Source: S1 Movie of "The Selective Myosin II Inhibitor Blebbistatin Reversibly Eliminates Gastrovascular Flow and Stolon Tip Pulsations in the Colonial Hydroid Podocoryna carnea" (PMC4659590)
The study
The authors film the tips of stolons, the tubular outgrowths by which a colony spreads over a surface, in living colonies on glass cover slips in a flow-through seawater chamber. They test what drugs acting on non-muscle myosin II (blebbistatin) and actin (latrunculin B) do to movements of the tip and of the fluid-filled stolon lumen.

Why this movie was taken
It is part of the basic description of tip cell movements; no inhibitor is mentioned for it. The strain is P3, a wild-collected clone. Transmitted light (differential interference contrast, 400X), greyscale, no fluorescent marker. Single panel, with the stolon tip at the left. According to the caption, arrows indicate selected cell margins; none are seen in the first or last frame. One frame every 8 s; the printed clock (hours:minutes:seconds) runs from 00:00:00 to 00:56:56. Scale bar 20 µm.

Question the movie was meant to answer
How, if at all, do the stolon tip and the apical and basal parts of its epidermal cells move over time, and how do their movements relate to one another?

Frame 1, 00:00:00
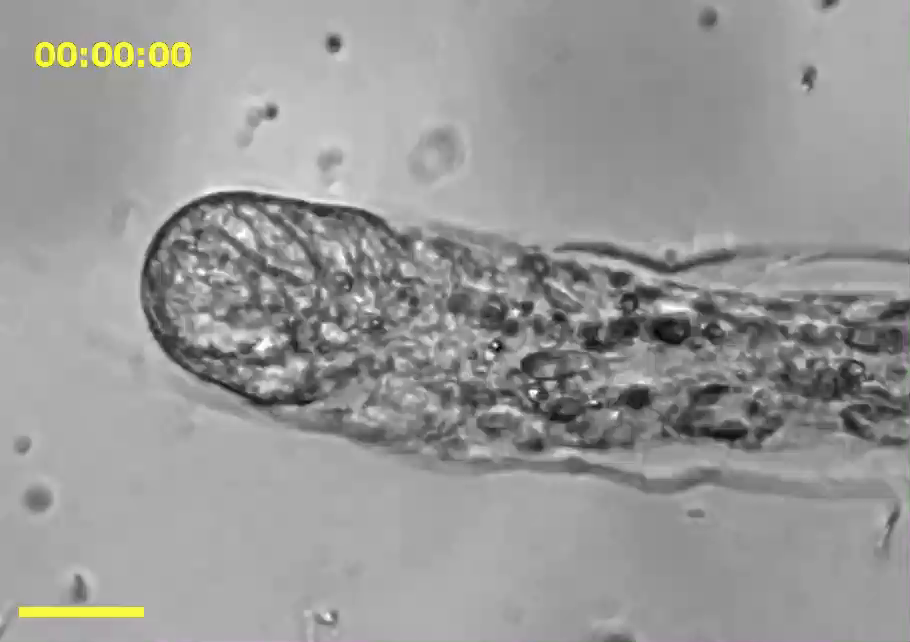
The subject is the growing end of a hydroid stolon, a two-layered tube. Its outer epidermis secretes a chitinous sheath, the perisarc, and sits on a thin mesoglea; inside, the gastrodermis lines a lumen carrying fluid shared by the colony. In hydroids generally, the tip does not divide its way forward: tissue made farther back moves up, and the tip advances in pulses of extension and partial retraction lasting minutes, while new perisarc hardens behind it. Each epidermal cell has an apical end toward the perisarc and a basal end toward the mesoglea. The movie asks whether those ends move together or separately as the tip cycles, which would help show whether cells pull the tip forward, perhaps through actomyosin, or whether lumen fluid pushes it.

At the start, the tip is a smooth, rounded dome, roughly 30 µm across, packed with cells whose oblique margins run inward and backward from the surface, so the basal ends probably lie behind the apical ones. Behind it, granular tissue, probably including gastrodermis, narrows away from the perisarc, leaving a gap. A paler central strip may be lumen, but no wide-open cavity is evident. One frame cannot tell whether the tip is extending or retracting.

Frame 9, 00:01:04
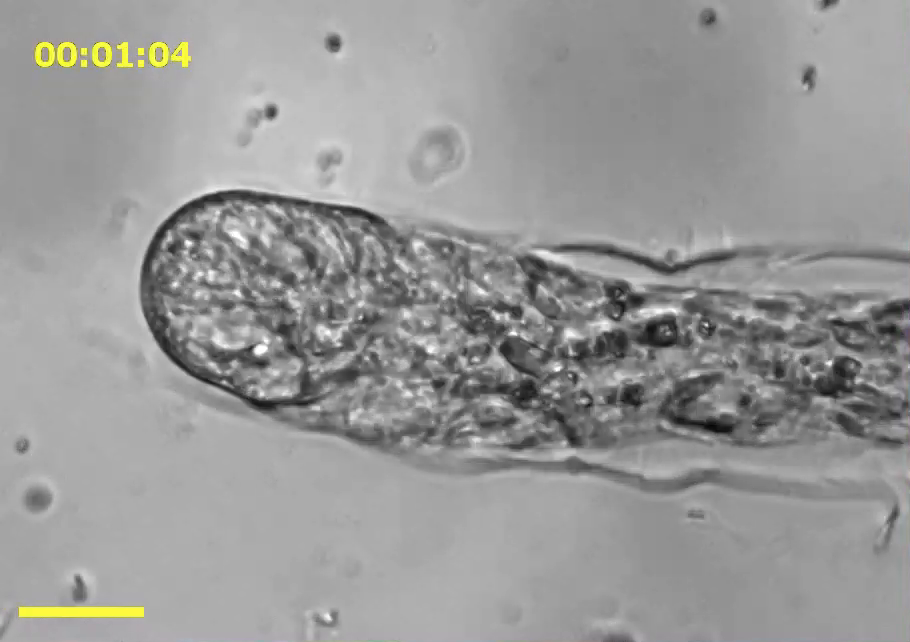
The stolon behind the tip is narrowing, probably because its lumen is draining, and the inner tissue creeps tipward as it does so while the apex stays still. Cells in the granular zone shift roughly 2–4 µm toward the tip in about a minute, and one oval cell also tilts as it goes. A large dark cell farther back moves only about 1 µm, so the tissue between them is probably being stretched lengthwise. The apex advances by no more than a fraction of a micron.

The epidermis on one flank draws about 2 µm away from the perisarc, lengthening the gap toward the tip, and the pale central strip fills with granular tissue. A tube that loses fluid should get thinner, and a wall that thins may lengthen, so emptying alone could carry the inner tissue forward. A pull from the front, by epidermal cells shortening or shifting their basal ends, could add to it but is not needed. The tip's oblique margins are less distinct after the brief refocus near 00:00:56, so basal motion there cannot be followed.

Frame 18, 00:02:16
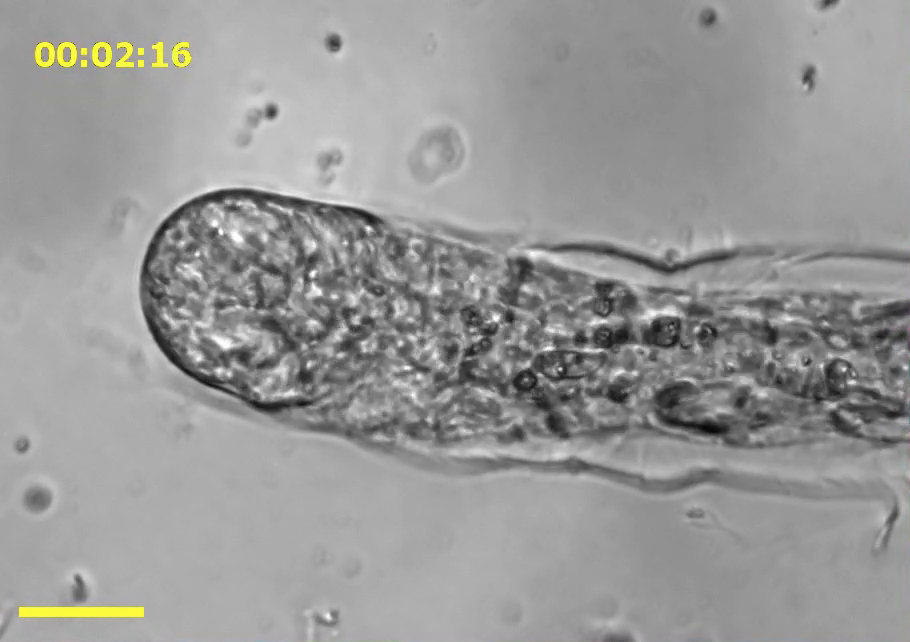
The inner tissue is still rearranging while the apex holds its place, but the even forward creep has broken up into unequal movements. Under the perisarc just behind the tip, a dark oblique band, probably an epidermal cell margin, swings upright. Its outer end stays nearly fixed while its inner end moves roughly 4–5 µm tipward, mostly after 00:01:36. If this is one margin, the basal end is advancing on an anchored apical end, as expected if basal and apical movements are separate. Focus drifts over the same period, so a different slice of a tilted margin could mimic part of this.

Nearby, one dark cell advances about 2 µm and the large dark cell about 1 µm, while others barely shift. The lengthwise stretch suggested earlier is therefore not clearly continuing. The oval cell seems to lie about 5 µm farther back, though a deeper cell may have replaced it in focus. No lumen opens here, so the force remains unidentified.

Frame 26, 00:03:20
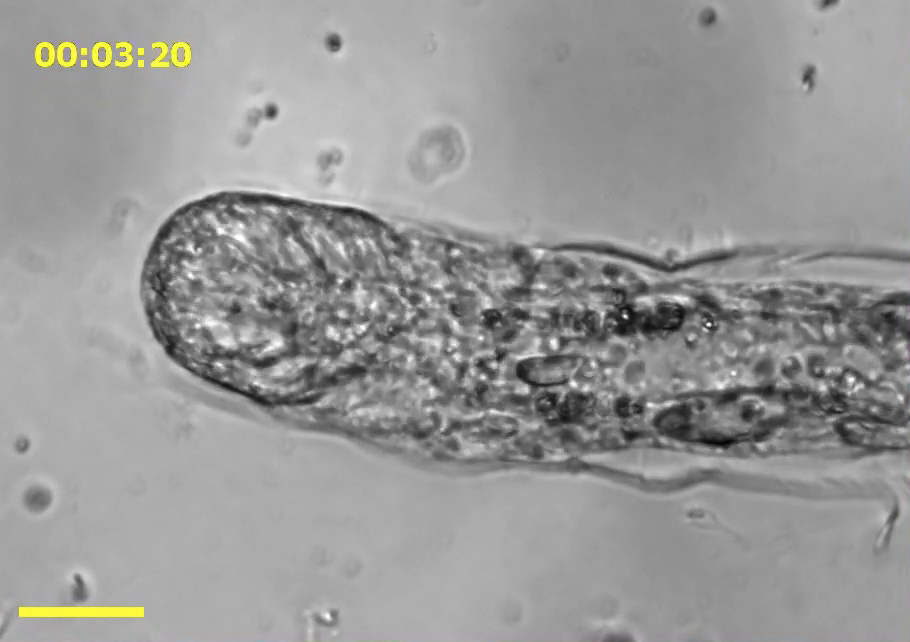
The stolon behind the tip swells abruptly sideways, probably because a pulse of fluid enters its lumen. Two rows of dark granular cells, likely gastrodermis on opposite walls, move apart by roughly 4–6 µm, and a paler strip becomes clear between them. The outer tissue spreads to the perisarc on both flanks, largely closing the gaps. Most of this happens in the 16 s before 00:02:40, after which the tissue nearly holds its width. In this species fluid in the stolons is driven by polyp contractions [PMC3743812], which could deliver such a sudden step. The perisarc and outside debris stay equally sharp, so refocusing is an unlikely cause, although a shifting tissue slice may exaggerate the pale strip.

The dark cells move outward far more than lengthwise. The apex does not go forward with the swelling; it slips back by about a quarter of a micron, so this filling does not push the tip out at once. Oblique epidermal margins are clearer again under the tip's flank, but whether their basal ends moved cannot be judged across the changing focal slice.

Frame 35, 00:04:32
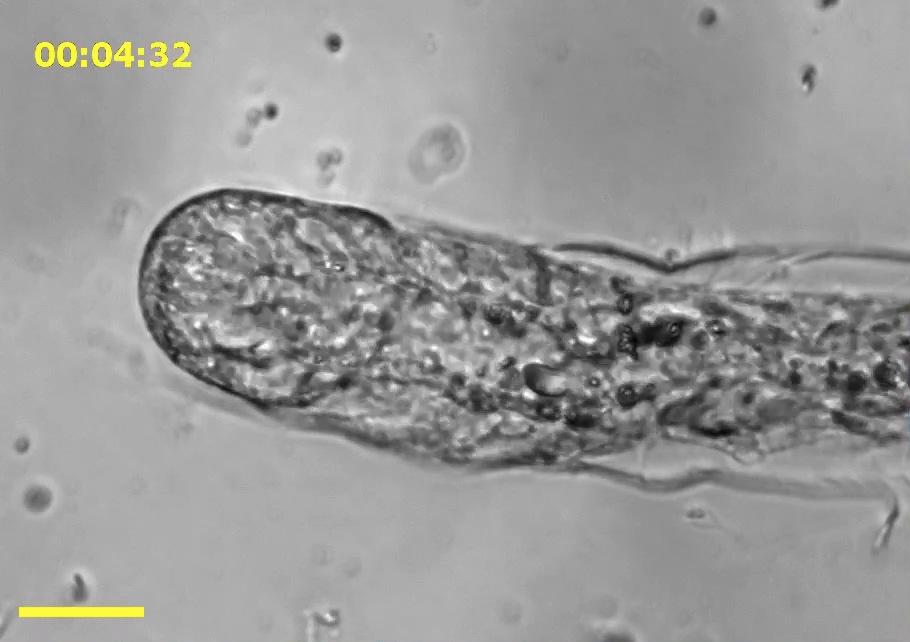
The stolon behind the tip is now narrowing again, probably because its lumen is draining, so the swelling was one half of a fill-and-empty cycle. The two rows of dark, likely gastrodermal cells come about 4 µm closer together, and the pale strip between them fills with granular tissue. The epidermis draws away from the perisarc, most clearly on the flank beside the large dark cell. The farther part narrows by 00:03:44, while the dark cells nearer the tip converge mainly afterward.

That order could mean the wall closes toward the tip and pushes some fluid ahead of it. A paler patch just behind the tip tissue from about 00:04:00 would fit, but the shifting focal slice could also produce it. Passive draining toward the colony remains possible.

The apex gains at most half a micron, so emptying neither visibly retracts the tip nor clearly drives it forward. The oblique epidermal margins blur by the end, leaving basal movement unresolved.

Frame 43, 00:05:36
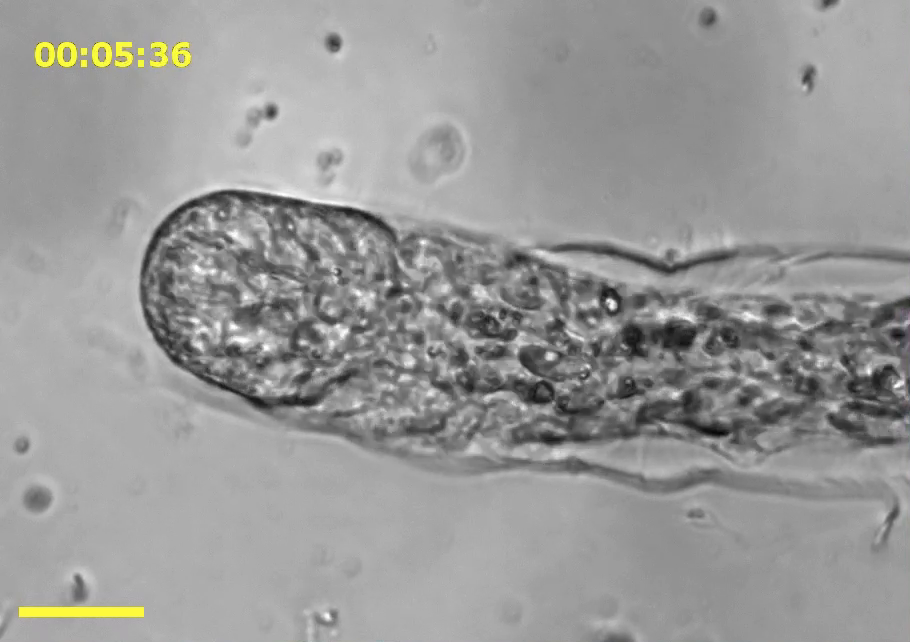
The narrowing has now reached the tissue just behind the tip, so the emptying phase appears to run from farther back toward the tip. The dark, likely gastrodermal cells on one wall move about 3 µm toward the midline while the opposite row hardly shifts. The pale patch suspected of being lumen fills with granular tissue, mostly after 00:05:12. The epidermis also leaves the perisarc closer to the tip, lengthening the gap on one flank by roughly 10 µm or more.

The tip outline neither bulges nor advances, so the tip did not visibly take up fluid pushed ahead of the closing wall. Drainage back toward the colony now seems likelier, although part of the filling-in may be a focus change after 00:05:12.

At the rear of the dome, a dark margin now curves inward more sharply, perhaps because a firm cap of tip epidermis stays put while the softer tissue behind it shrinks. Basal ends inside the dome still cannot be followed.

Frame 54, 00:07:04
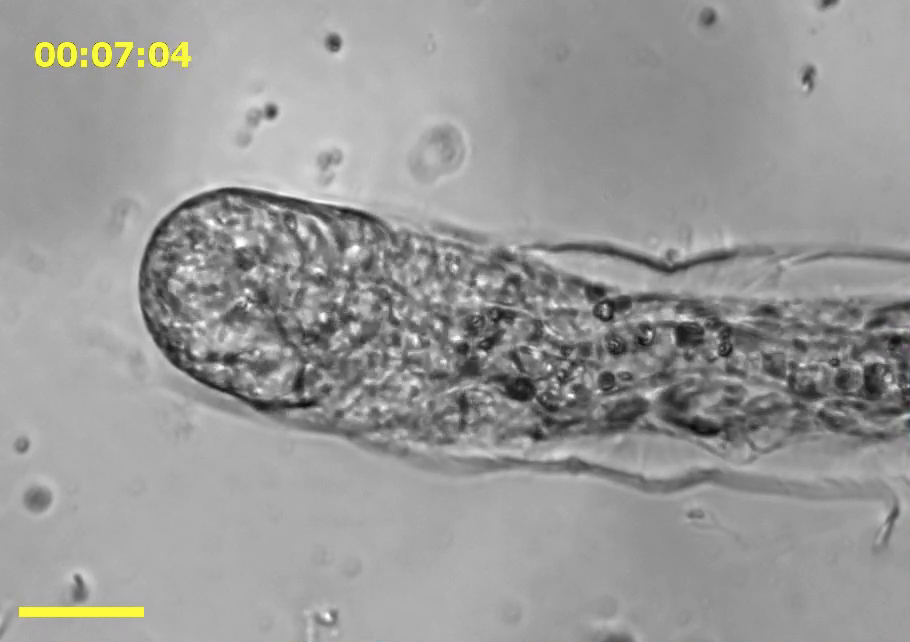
Inner tissue is creeping toward the tip again while the stolon stays narrow, so this movement does not seem to need a filling lumen. A round dark cell near the midline advances roughly 3.5 µm, mostly before 00:06:32, and the oval cell beside it advances about 2 µm before fading from focus. Dark, likely gastrodermal cells in the opposite row also go forward, but after 00:06:32 several slip back 2–4 µm while the round cell keeps its place. The gastrodermis is therefore probably sliding or stretching locally, and a faint pale strip between the rows may mark early refilling.

Under the epidermis behind the dome, a short dark bar turns upright as its inner end moves about 1–1.5 µm tipward over a nearly fixed outer end. If it is a cell margin, this again suggests basal movement on an anchored apical end.

The apex barely moves. The sharp inward curve behind the dome softens without clear swelling, which weakens my firm-cap idea, though focus may contribute.

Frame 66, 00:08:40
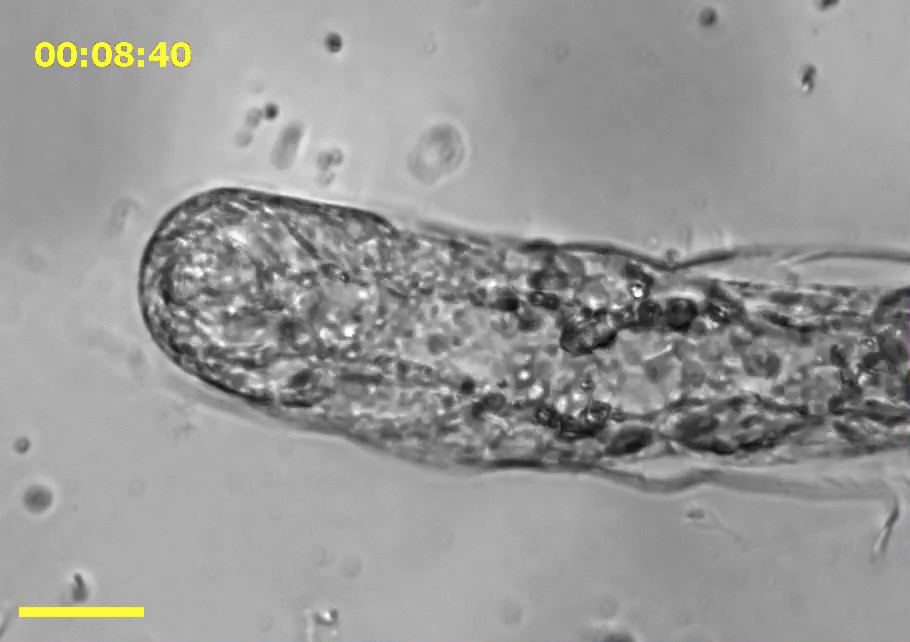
The stolon is refilling, and this second, clearer opening of the lumen supports a repeating fill-and-empty cycle. From about 00:07:36 a pale channel opens farther back and extends toward the tip, as expected if fluid enters from the colony. Small bodies change position within it, probably particles carried by the fluid. The two dark, likely gastrodermal rows each move outward about 3–4 µm, and the epidermis closes much of the gap to the perisarc behind the dome by 00:08:40.

The rows also shift lengthwise. The round dark cell, probably the one that crept forward earlier, returns about 4 µm away from the tip, and cells in the opposite row bunch against a dark cell that itself moves slightly tipward. The gastrodermis may shorten locally as it widens, so the backward slip after 00:06:32 was perhaps the start of refilling.

The apex still barely moves, so filling again fails to push it out immediately. Epidermal margins stand out obliquely midway, but focal change prevents tracking their basal ends.

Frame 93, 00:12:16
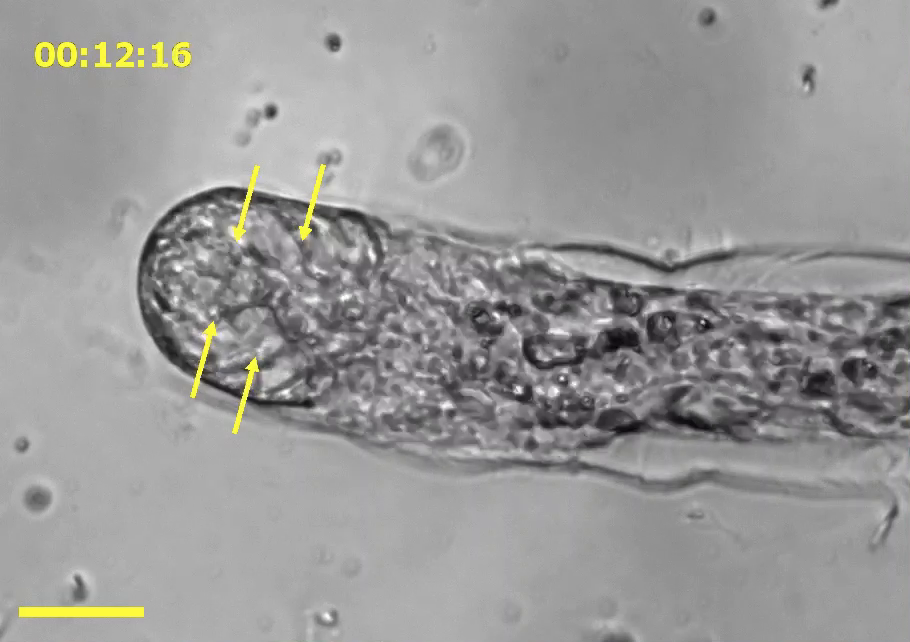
The stolon is emptying again, completing a second fill-and-empty cycle, and this time the tip epidermis visibly changes shape as it drains. The lumen is still open at 00:09:20. By 00:11:04 granular tissue has largely filled it, and the epidermis has left the perisarc on both flanks. A recognisable chain of dark, likely gastrodermal cells moves inward and about 4–7 µm tipward, mostly before 00:11:04, then slows.

Meanwhile the rear of the dome rounds into a distinct shoulder. Its last margin turns inward almost upright, and arrowed margins on both flanks curve inward more steeply than the backward slant at 00:08:40. The basal ends have therefore probably moved tipward over nearly fixed apical ends, although focus shifted around 00:09:52. The arrows appear too late to trace this path.

The apex gains under half a micron. The firm-cap idea I had weakened regains support, but its cells are being reshaped. Their contraction could pull the inner tissue forward, or drainage could simply release it.

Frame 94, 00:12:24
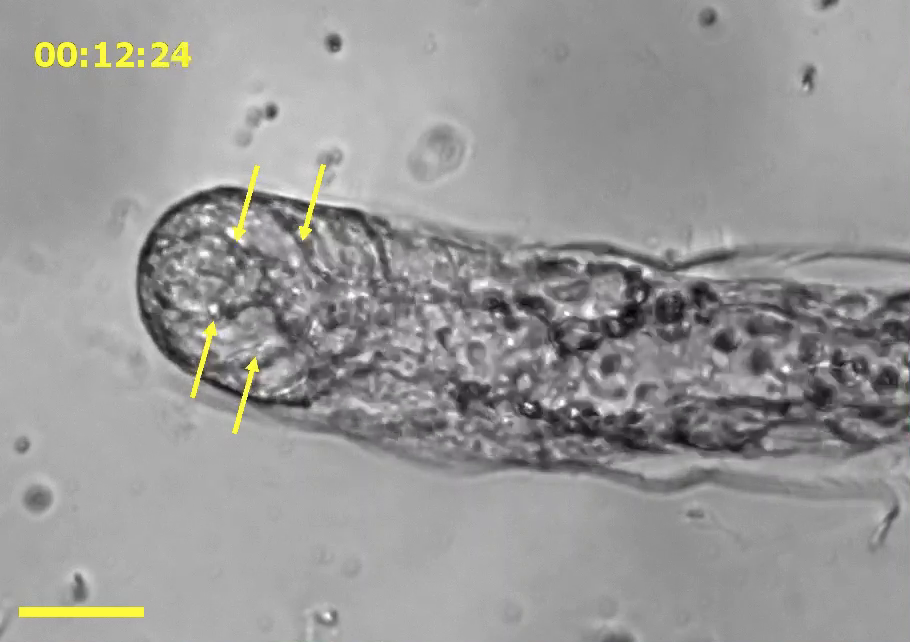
The stolon is refilling abruptly: within 8 s a fluid-filled lumen reappears behind the tip. The granular core seen at 00:12:16 gives way to a pale channel holding separate dark, rounded bodies, probably particles or loose cells carried in the fluid. The dark, likely gastrodermal cells now line its walls, and the epidermis spreads roughly 2–3 µm outward on each flank, closing much of the gap to the perisarc. Such speed suggests a pulse of fluid from the colony. The perisarc blurs slightly, so a focus shift probably exaggerates the change, but is unlikely to explain both gaps narrowing.

At the rear of the dome, the rounded shoulder flattens and its last margin slants backward again. The nearby arrowed margin also looks more oblique, so basal ends have probably moved away from the tip over nearly fixed apical ends. The apex does not measurably move. Such rapid reversal suggests that fluid pressure can reshape the cap, though simultaneous relaxation of its cells remains possible.

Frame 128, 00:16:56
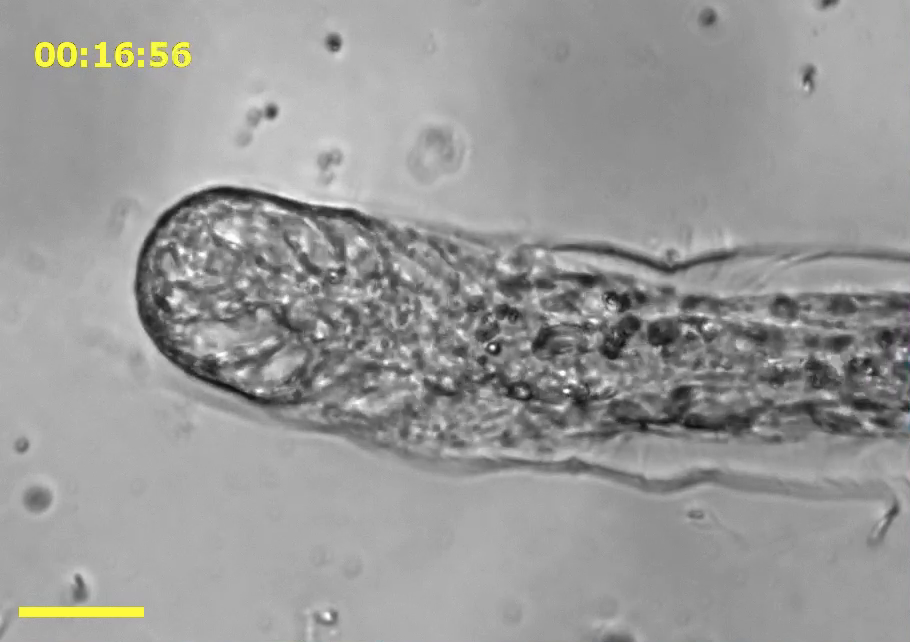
The stolon completes a third fill-and-empty cycle, about five minutes after the second, so the lumen pulses fairly regularly. Fluid holds the lumen open, with rounded bodies changing position in it, until about 00:13:52. By 00:14:40 the farther part has narrowed while a pale pocket remains nearer the tip; by 00:15:28 that pocket has closed too, and the epidermis has left the perisarc. This repeats the back-to-tip order of closure.

The gastrodermis moves with the cycle. A ring-like cell slips about 2 µm away from the tip during filling, then travels roughly 6 µm tipward and 4 µm inward by 00:16:08. Neighbouring dark cells then slip back 1–3 µm, possibly as refilling begins, although the lumen has not visibly reopened.

The apex stays within about half a micron of its place while the dome again reshapes. Its rear margin on one flank curls inward into a shoulder by 00:14:56, while the pocket behind is still closing. Another margin stands almost upright by 00:16:24, and the margins slant backward again by 00:16:56. Basal ends have therefore probably swung tipward and back over nearly still apical ends, as in the previous cycle, although a changing focal slice prevents following one cell throughout.

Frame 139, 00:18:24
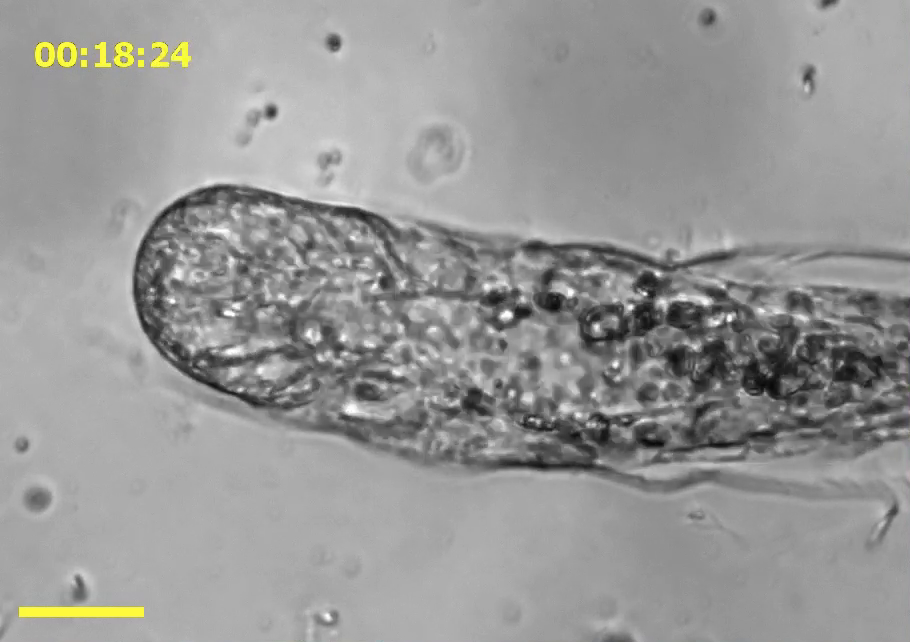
The stolon is refilling, and fluid clearly arrives from the colony, beginning a fourth cycle. A dense cluster of dark, rounded bodies, probably loose cells or particles, enters the lumen at about 00:17:28. It travels roughly 20 µm tipward by 00:17:52, then slows and spreads out. A pale cavity opens ahead of it, so the fluid's leading edge outruns the cluster.

The gastrodermis is pushed outward and backward: the ring-like cell moves about 3 µm outward and 7 µm away from the tip. Its neighbours' earlier slip was therefore probably the start of filling. The epidermis meets the perisarc again behind the dome.

Inside the dome, rear margins are steep at 00:17:28–00:17:36, then slant backward by 00:18:24, while the apex gains at most half a micron. Basal ends probably swing backward as pressure rises, though focus drifts. This refill takes nearly a minute, so the 8 s jump at 00:12:24 may not represent normal filling speed.

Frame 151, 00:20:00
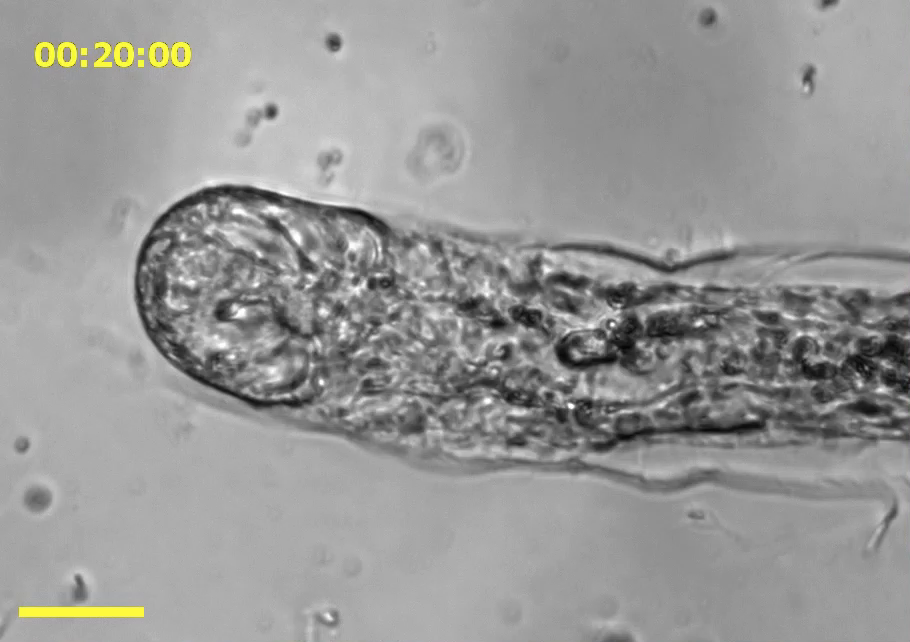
The stolon is emptying again, and its lumen contents now show that fluid drains back toward the colony. Rounded bodies remain in the lumen at 00:19:28, but by 00:20:00 most have left the area beside the ring-like cell, and the dense cluster lies about 15 µm farther back. The epidermis has withdrawn from the perisarc on both flanks by 00:19:12, and granular tissue then fills the lumen behind the dome, leaving a small pale pocket.

The ring-like cell moves about 4 µm inward, mostly by 00:19:12, and roughly 2–3 µm tipward, partly later. The dome reshapes mainly after 00:19:28: its rear margins swing from a backward slant to nearly upright, forming a rounded shoulder on both flanks. Basal ends probably move tipward while the apex stays within half a micron of its place. A refocus at 00:18:56 changes the slice, but most reshaping follows it.

Because draining leads, falling pressure may release the cap, though later contraction could add to it.

